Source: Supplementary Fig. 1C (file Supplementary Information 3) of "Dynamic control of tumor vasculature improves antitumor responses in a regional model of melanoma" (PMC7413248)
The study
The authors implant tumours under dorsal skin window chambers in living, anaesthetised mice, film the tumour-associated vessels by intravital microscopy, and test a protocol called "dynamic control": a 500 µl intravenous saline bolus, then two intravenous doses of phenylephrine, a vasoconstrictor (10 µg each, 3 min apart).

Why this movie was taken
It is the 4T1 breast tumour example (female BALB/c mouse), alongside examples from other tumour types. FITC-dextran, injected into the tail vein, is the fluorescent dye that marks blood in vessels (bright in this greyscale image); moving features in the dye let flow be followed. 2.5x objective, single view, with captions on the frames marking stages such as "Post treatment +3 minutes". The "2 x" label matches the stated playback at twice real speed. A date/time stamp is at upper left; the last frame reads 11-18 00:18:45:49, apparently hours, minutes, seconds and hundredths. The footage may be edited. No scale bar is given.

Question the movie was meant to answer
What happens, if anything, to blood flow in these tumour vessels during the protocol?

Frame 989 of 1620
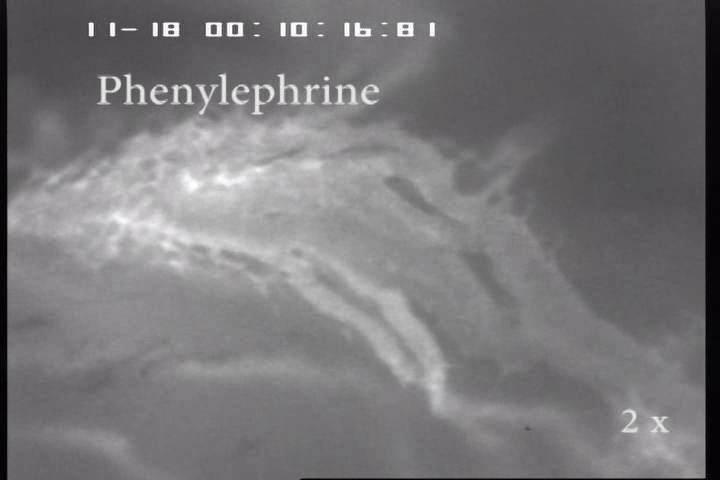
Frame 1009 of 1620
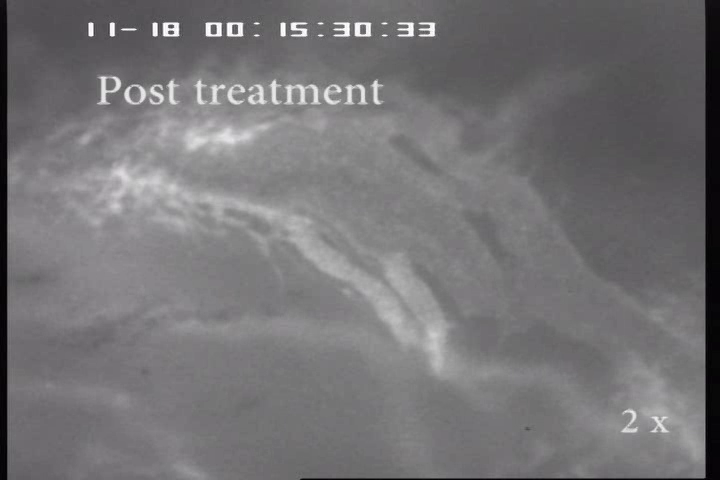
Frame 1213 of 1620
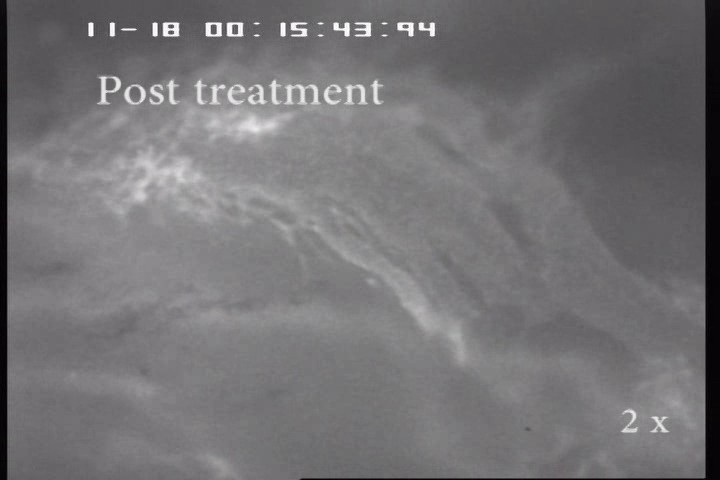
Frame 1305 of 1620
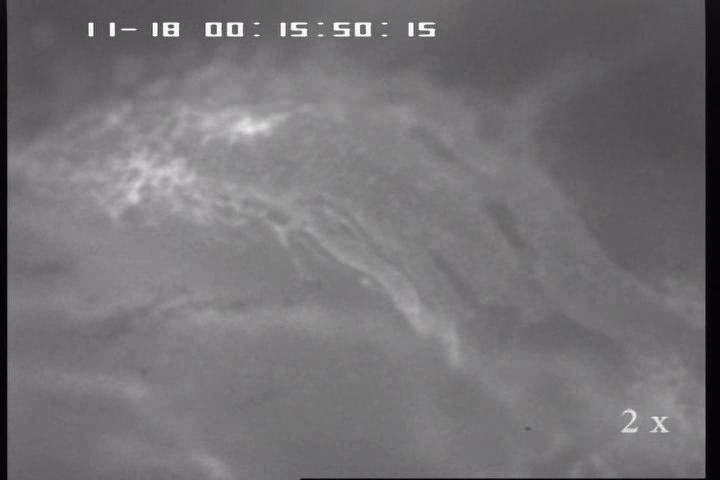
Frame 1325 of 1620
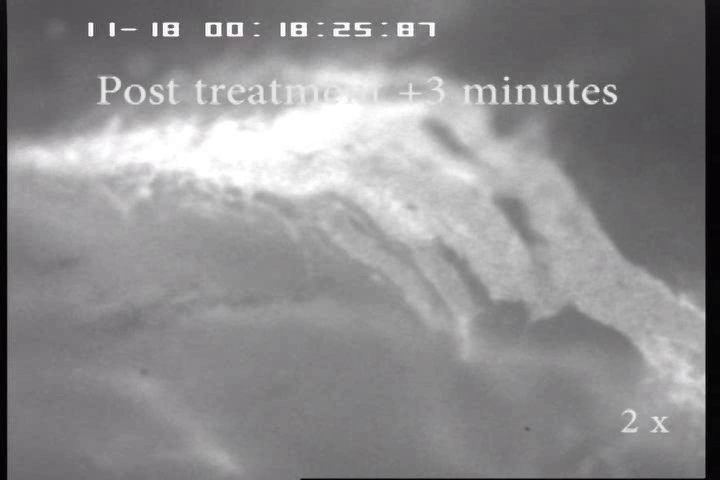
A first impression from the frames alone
The whole bed reverses on camera, then comes close to stasis. Seen: the dextran texture drifts forward weakly, turns at about 00:15:33, then runs backward in sheet, trunk and branches. Poorly labelled sheet blood clears the inner branch and then the outer from the sheet end (1062, 1109, 1155, 1201). No drift is resolvable by 1305. Known: reversal needs the pressure difference across the segment to change sign. Inference: the two ends must have been at nearly equal pressure, so a small change in host feeders or outflow could flip the bed. Forward flow has returned by 1337, so this could be one swing of a slow oscillation rather than a single drug effect.

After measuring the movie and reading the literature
Drug-slowed tumour blood flow turns backward on camera
In one mouse given saline and a vessel-constricting drug, slowed blood in a breast tumour's vessels turned and ran backward for about 15 seconds and then weakened, a reversal the source paper already reports.

What cannot be shown comes first: the cause. There is one mouse, one movie and one sign change, with no untreated or single-agent film, no pressure trace and no continuous record.

The backward flow itself is real. In the phenylephrine clip the dye texture moves up and left in all four vessel lines I drew. Between about 15:33 and 15:48 in the post-treatment clip all four run the other way. Outside breathing jerks, 26 of 27 frame pairs favour backward motion in the outer branch, 23 of 27 in the sheet, 23 of 27 in the trunk and 21 of 27 in the inner branch. The turn is firmly caught in only two of the four, the outer branch and the sheet (0 of 4 pairs backward in each before it). The trunk is weak beforehand and the inner branch has no readable direction, so "the whole bed reverses on camera" is too wide.

Poorly labelled sheet blood then clears both branches, beginning at the sheet end: the inner branch at 15:34.5, 38.3 and 40.5 along its length, the outer at 37.3, 40.5 and 40.7, while sheet and tissue brightness hold steady. That order is hard to explain by focus.

Near-stasis is not established. Drift falls to about 5-8 px/s by 15:48; afterwards correlations are too low to tell stopping from lost texture. Three minutes later trunk and sheet run forward, the outer branch slowly, and the inner branch cannot be read.

Some results weaken the reading. A breathing jerk immediately precedes the turn, though about nine others bring no lasting turn. The last two seconds lean up-left in three of four lines, at noise level. Tissue lines carry little texture, so they are a weak control; fixed bands that stay vertical in the raw kymographs serve better. B16 agrees only by eye and in one of two vessels; CT26 could not be tracked.

The event is already in print. The source paper reports transient reversal in this movie "at approximately 15:34:90" and return to normal about three minutes after the second dose. It plots one B16 mouse below zero, and a companion abstract reports the same effect.

Reversal requires the pressure difference to change sign. Host vasoconstriction is the likely reason, and the authors suggest it while saying the mechanism was not addressed. A spontaneous swing is possible, since tumour flux varies over minutes, but one turn cannot show an oscillation. What remains new is detail: the time of turning, the washout order and uneven recovery.

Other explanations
1. Spontaneous slow oscillation. For: slowing after the turn, forward flow later, and a noise-level up-left tendency in 3 of 4 lines after 15:48.3. Against: only one sign change is resolved in 20 s. Untested; about 15%.
2. Handling, injection, breathing or chamber movement shifting pressures. For: a jerk at 15:32.3-32.9 immediately precedes the turn, which corrects my first draft. Against: about nine other jerks, several larger, bring no lasting turn, and backward flow persists through them. About 15%.
3. Registration drift, focus change or reversed playback. Against: fixed bands stay vertical, clearing is ordered, sheet brightness flat, clock runs forward. Below 3%.
4. Temporal aliasing. Against: slow continuous streaks pass through zero and washout goes the same way. Below 2% here; it does limit sheet and trunk at baseline and bolus.

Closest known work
PMC7413248 (source, opened): the same event in the same movie. Nearest known; left as new is only detail: turn at about 15:33, washout order in 2 branches, late slowing, slow outer branch at +3 min. PMC8823427 (opened): same first author, B16 abstract, transient reversal in functional vessels without diameter change; not 4T1. PMC2033835 (opened in part): spontaneous at-least-twofold changes in red-cell flux in over 50% of tumour microregions in an hour; "reversed" there means the change was undone, not that flow direction flipped.

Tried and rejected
Reversed playback or internal splice: clock forward in the frames checked. Focus, bleaching, drift: checks. Reading that the clip starts reversed and returns to normal: rejected, since the trackable clips run up-left. First-draft claim that no tissue step accompanied the turn: wrong, withdrawn. First-draft claim that trunk and inner branch clearly turned: narrowed. Inner branch still reversed at +3 min: dropped, a check gave 0 to +5 px/s but a check mixed signs at r 0.14-0.20. A check registration script failed, replaced by a check. Baseline/bolus block tracking had only 5 and 1 quiet pairs, the baseline ones static, so unused. B16/CT26 block tracking uninformative.

